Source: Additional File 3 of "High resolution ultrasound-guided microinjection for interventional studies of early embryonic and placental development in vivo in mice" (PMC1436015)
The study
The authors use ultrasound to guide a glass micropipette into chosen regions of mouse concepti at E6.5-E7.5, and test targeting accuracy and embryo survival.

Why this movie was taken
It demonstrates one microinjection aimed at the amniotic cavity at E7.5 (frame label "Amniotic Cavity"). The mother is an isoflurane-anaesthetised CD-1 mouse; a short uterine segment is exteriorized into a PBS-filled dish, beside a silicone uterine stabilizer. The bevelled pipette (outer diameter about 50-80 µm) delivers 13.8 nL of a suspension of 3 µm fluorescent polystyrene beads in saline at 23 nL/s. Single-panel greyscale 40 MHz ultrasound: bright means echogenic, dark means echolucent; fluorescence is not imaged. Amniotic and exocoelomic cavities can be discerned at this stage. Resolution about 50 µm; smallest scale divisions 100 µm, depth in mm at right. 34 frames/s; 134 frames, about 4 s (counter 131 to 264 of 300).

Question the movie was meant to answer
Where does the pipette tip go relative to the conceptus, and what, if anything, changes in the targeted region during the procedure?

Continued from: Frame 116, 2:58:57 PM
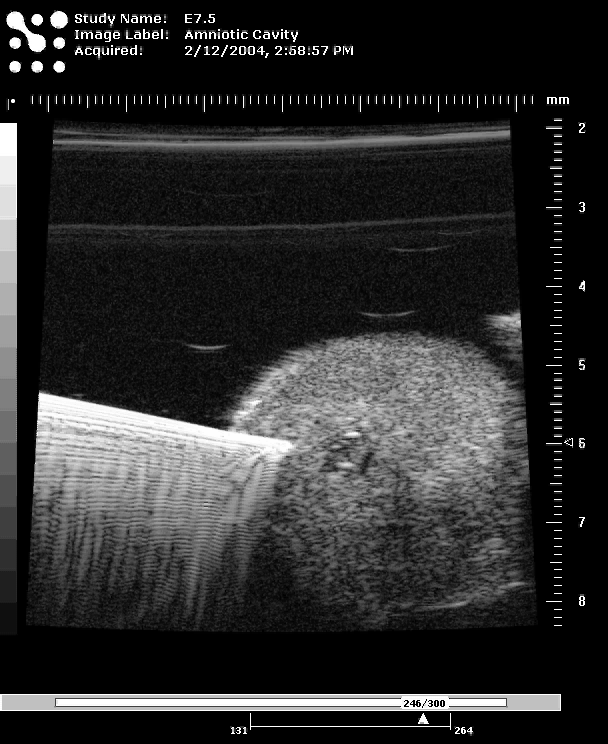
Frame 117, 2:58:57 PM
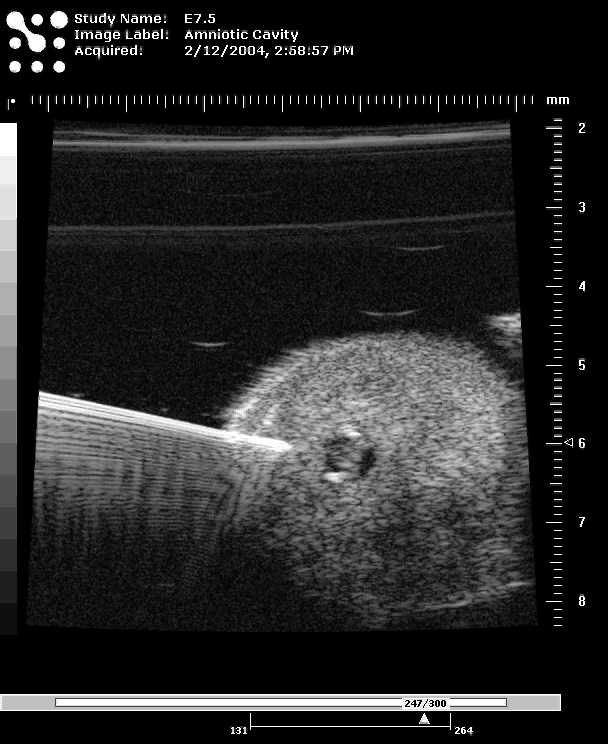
The conceptus has kept its fluid spaces: in one frame step (about 0.03 s), dark fluid reappears on both sides of the grey core, and the bright lower interface returns with it. The tip stays parked in decidua about 0.4 mm short of the fluid, and the dome barely moves, so neither inflow nor a wall springing open is a likely cause. Shaft reverberation falls in the same step and faint bath echoes shift slightly, so this reversal supports the earlier view that the last loss of contrast came from beam alignment or imaging plane, not collapse or bead filling.

The core, about 0.2 mm across, returns in the same place between the same interfaces, so it is probably real material. Its identity remains open: retained beads are likely, but displaced embryonic wall could look like this. Delivery remains unproven.

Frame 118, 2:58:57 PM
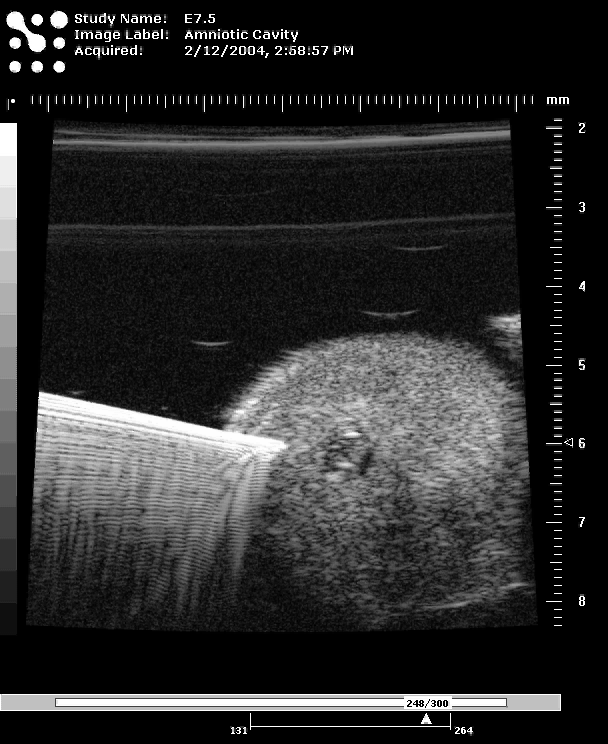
The conceptus shows no convincing physiological change over this single frame step (about 0.03 s). The dome and near uterine edge hold still, and the tip stays in decidua about 0.4-0.5 mm short of the fluid; its apparent retreat of about 0.05-0.1 mm is close to the resolution limit.

The far fluid crescent greys and shrinks again and the lower interface dims as shaft reverberation surges, repeating the loss that reversed one step earlier. Embryonic walls are unlikely to collapse and reopen this fast without displacing their neighbours, so alternating beam alignment or imaging plane remains the better explanation. The upper interface stays bright, so the conceptus as a whole has not left the plane.

A small bright echo now stands out within the grey core. It could be beads or a fold of embryonic wall, but because it sharpens with the imaging change, it is not evidence of new material arriving. Delivery remains unproven.

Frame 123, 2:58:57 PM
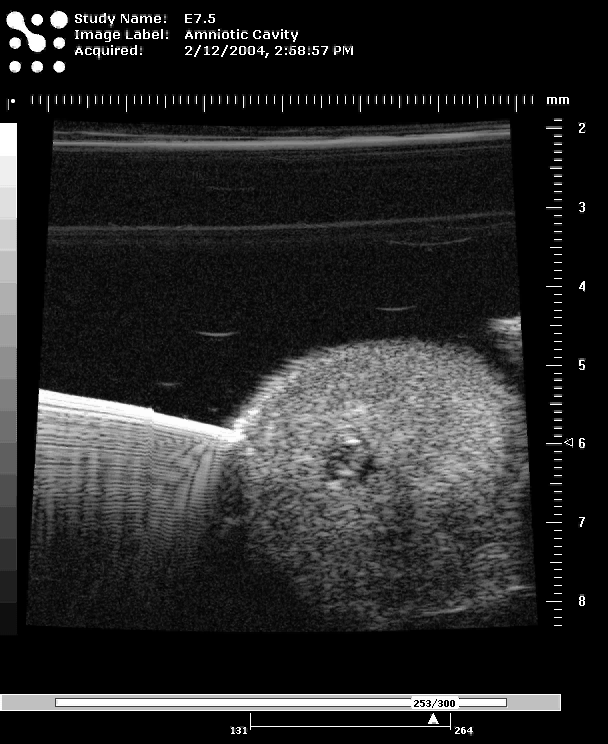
The decidua is releasing the pipette and appears to close behind it. Over about 0.15 s the tip withdraws steadily by roughly 0.55 mm, reaching the uterine margin about 1 mm short of the embryonic fluid. The near uterine edge does not follow and ends up to 0.1 mm the other way, so the shaft now slides freely. No open track is visible in the vacated tissue, probably because soft decidua recoils into it, though a 50-80 µm track would be hard to resolve.

The conceptus and dome sink together by only about 0.05-0.1 mm. The grey core, its bright echo and a partial dark rim persist, but the original wide spaces do not return. Direct pressure from the tip can no longer explain this; retained beads, lasting wall displacement, fluid loss or a different imaging plane could. The rim remains visible despite strong shaft reverberation, so I linked those two too tightly before. Delivery remains unproven.

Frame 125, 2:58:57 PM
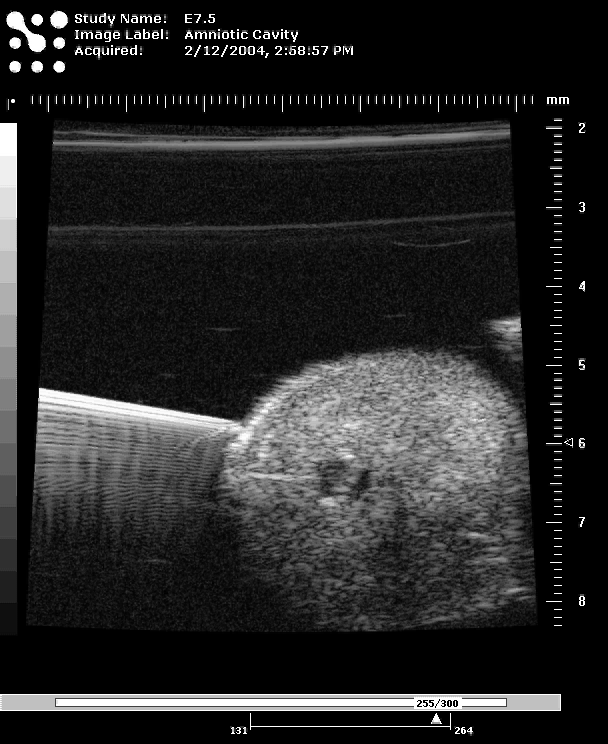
The uterine wall is probably springing back as its grip on the pipette gives way. Over about 0.06 s, the dome and conceptus drop 0.15-0.2 mm while the tip rises about 0.15 mm against the outer margin, with most of this in the first frame step. The dome falls well below the level it held between its two lifts, so a breath alone does not explain it. The opposite movements suggest release of sideways strain between gripping tissue and flexed shaft.

A thin echogenic line, faint and then clear, now crosses about 0.9 mm of decidua from the margin to the near side of the conceptus. It was probably left by the pipette, and came into view as the tissue dropped. Beads, trapped gas or the cut tissue faces could make it bright; beads here would mean leakage.

The conceptus again shows two spaces between its bright caps, split by a grey band that may be the original partition. The farther one is about as dark as at the start, but the nearer one has roughly half the decidua's echo level, against about a quarter before entry. Suspended beads would fit this one-sided change, though partial-volume echoes could contribute. Delivery is probable, not proven.

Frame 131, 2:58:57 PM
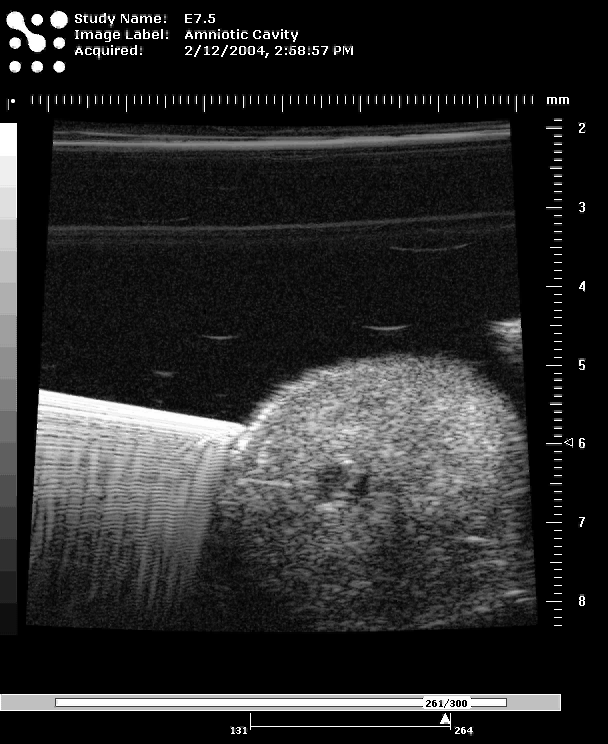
The conceptus holds its architecture now that the pipette is out of it: over about 0.18 s, two small echolucent spaces and the grey band between them persist between the bright caps. They neither collapse nor expand, so no rapid fluid loss is evident, although the nearer space stays greyer than at the start. The dome, caps and track sink together by only about 0.05-0.1 mm, probably residual settling of the uterine segment, while the tip stays against the outer margin.

The echogenic line through the decidua persists for most of the interval without spreading, which strengthens its reading as a pipette track. Its inner part then fades in the last frame step, as shaft reverberation surges and bath echoes shift, so a changed imaging plane is likelier than the track closing. No echogenic plume leaves the puncture, but slow leakage could go unseen. Beads still cannot be told apart from tissue, so delivery remains unproven.

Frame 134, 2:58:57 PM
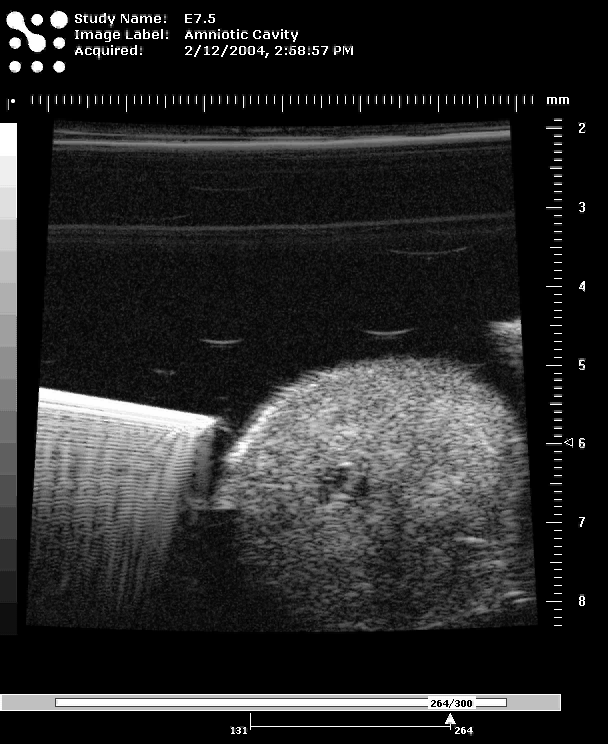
The uterus has now fully released the pipette. Over about 0.09 s the tip withdraws steadily by roughly 0.3-0.4 mm, opening a dark gap of bath fluid beside the uterine wall. The dome sinks by no more than about 0.05 mm, so most of the elastic strain had probably already been relieved.

The echogenic track returns, then fades in the final frame step as the nearer embryonic space breaks into smaller dark patches. Bath echoes also shift, so a changed imaging plane is likelier than track closure or cavity collapse. A faint wisp beside the tip could be bevel echo or escaping material, but no clear plume follows.

The conceptus ends with small fluid spaces around grey material between its bright caps. The movie supports entry into the conceptus, an abrupt echo at the bevel while the tip was parked, and a nearer, labelled cavity that is greyer afterwards. Together these make bead delivery probable. They do not prove what the material is, how much stayed, or that the embryo survives.

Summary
At E7.5, soft, cellular decidua encloses the mouse conceptus, whose two fluid spaces appear dark on either side of a tissue band. Initially, the pipette tip lay in decidua just short of the nearer space. Over about 0.65 s (2:58:53-54) it advanced, first carrying the tissue along, then sliding through it and overshooting the line of both spaces. As it eased back, the farther space reappeared beyond the tip (about 1.1-1.3 s), so the compression was partly elastic. The tip then parked until about 2.7 s. At about 1.8 s a bright echo appeared above the bevel within one frame, faded slowly, and the region in front of the tip turned greyer. The tip withdrew into decidua by about 3.0 s, leaving a grey core in the nearer compartment, and cleared the uterine wall at about 3.9 s (2:58:57). The uterine segment bobbed twice, about 1.7 s apart, probably with maternal breathing, since an uninjected conceptus bobs the same way. On release, it sank, ending about 0.3 mm lower than at the start.

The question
Answered for position, partly for delivery. On the counter, 131 shows the tip just outside the conceptus, about 152 shows it past both spaces, and 174 shows it back on the near side of the farther space. It is leaving by 226, lies in decidua by 233, and is outside the uterus by 264. The label and path make the nearer space the probable amniotic cavity, but the amnion is not resolved. The targeted region does change: an echo about 0.2 by 0.08 mm appears at the bevel between 190 and 191 with no movement of tip or tissue, and the nearer space, dark in 131, is largely grey in 247 while the farther one stays dark. Bead delivery is the most probable cause; displaced wall, a bubble or a shifted plane cannot be excluded, and survival is not tested.

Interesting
1. The nearer space greys while the farther one stays dark, although the tip had passed the line of both. The partition may survive, or reseal, and confine material to one compartment. Confidence is moderate for the one-sided change and low for the cause; the companion exocoelomic clip ends with a dark cavity after withdrawal, so a withdrawn tip need not leave a grey core, but nor need an injection. Test: compare bead, saline and no-injection punctures, then section the embryos for fluorescence.

2. The conceptus shows no large swelling, although 13.8 nL could rival the cavity's rough 10 nL volume. The nearer compartment with its band widens from about 0.34 to 0.45 mm, but the distance between the caps stays near 0.6 mm. Fluid may leak, displace embryonic fluid or spread out of plane. Confidence is moderate that any expansion is small, low about why. Test: three-dimensional imaging with a recorded injection trigger, and tracer recovery from cavities and bath.

3. The decidua grips the shaft, then releases it, and an echogenic line later marks the probable track. Stored strain could load the embryo even after the tip leaves it. Confidence is moderate for grip and release, low for the line's composition. Test: force-sensing pipettes at several speeds, then histology for beads or torn tissue.

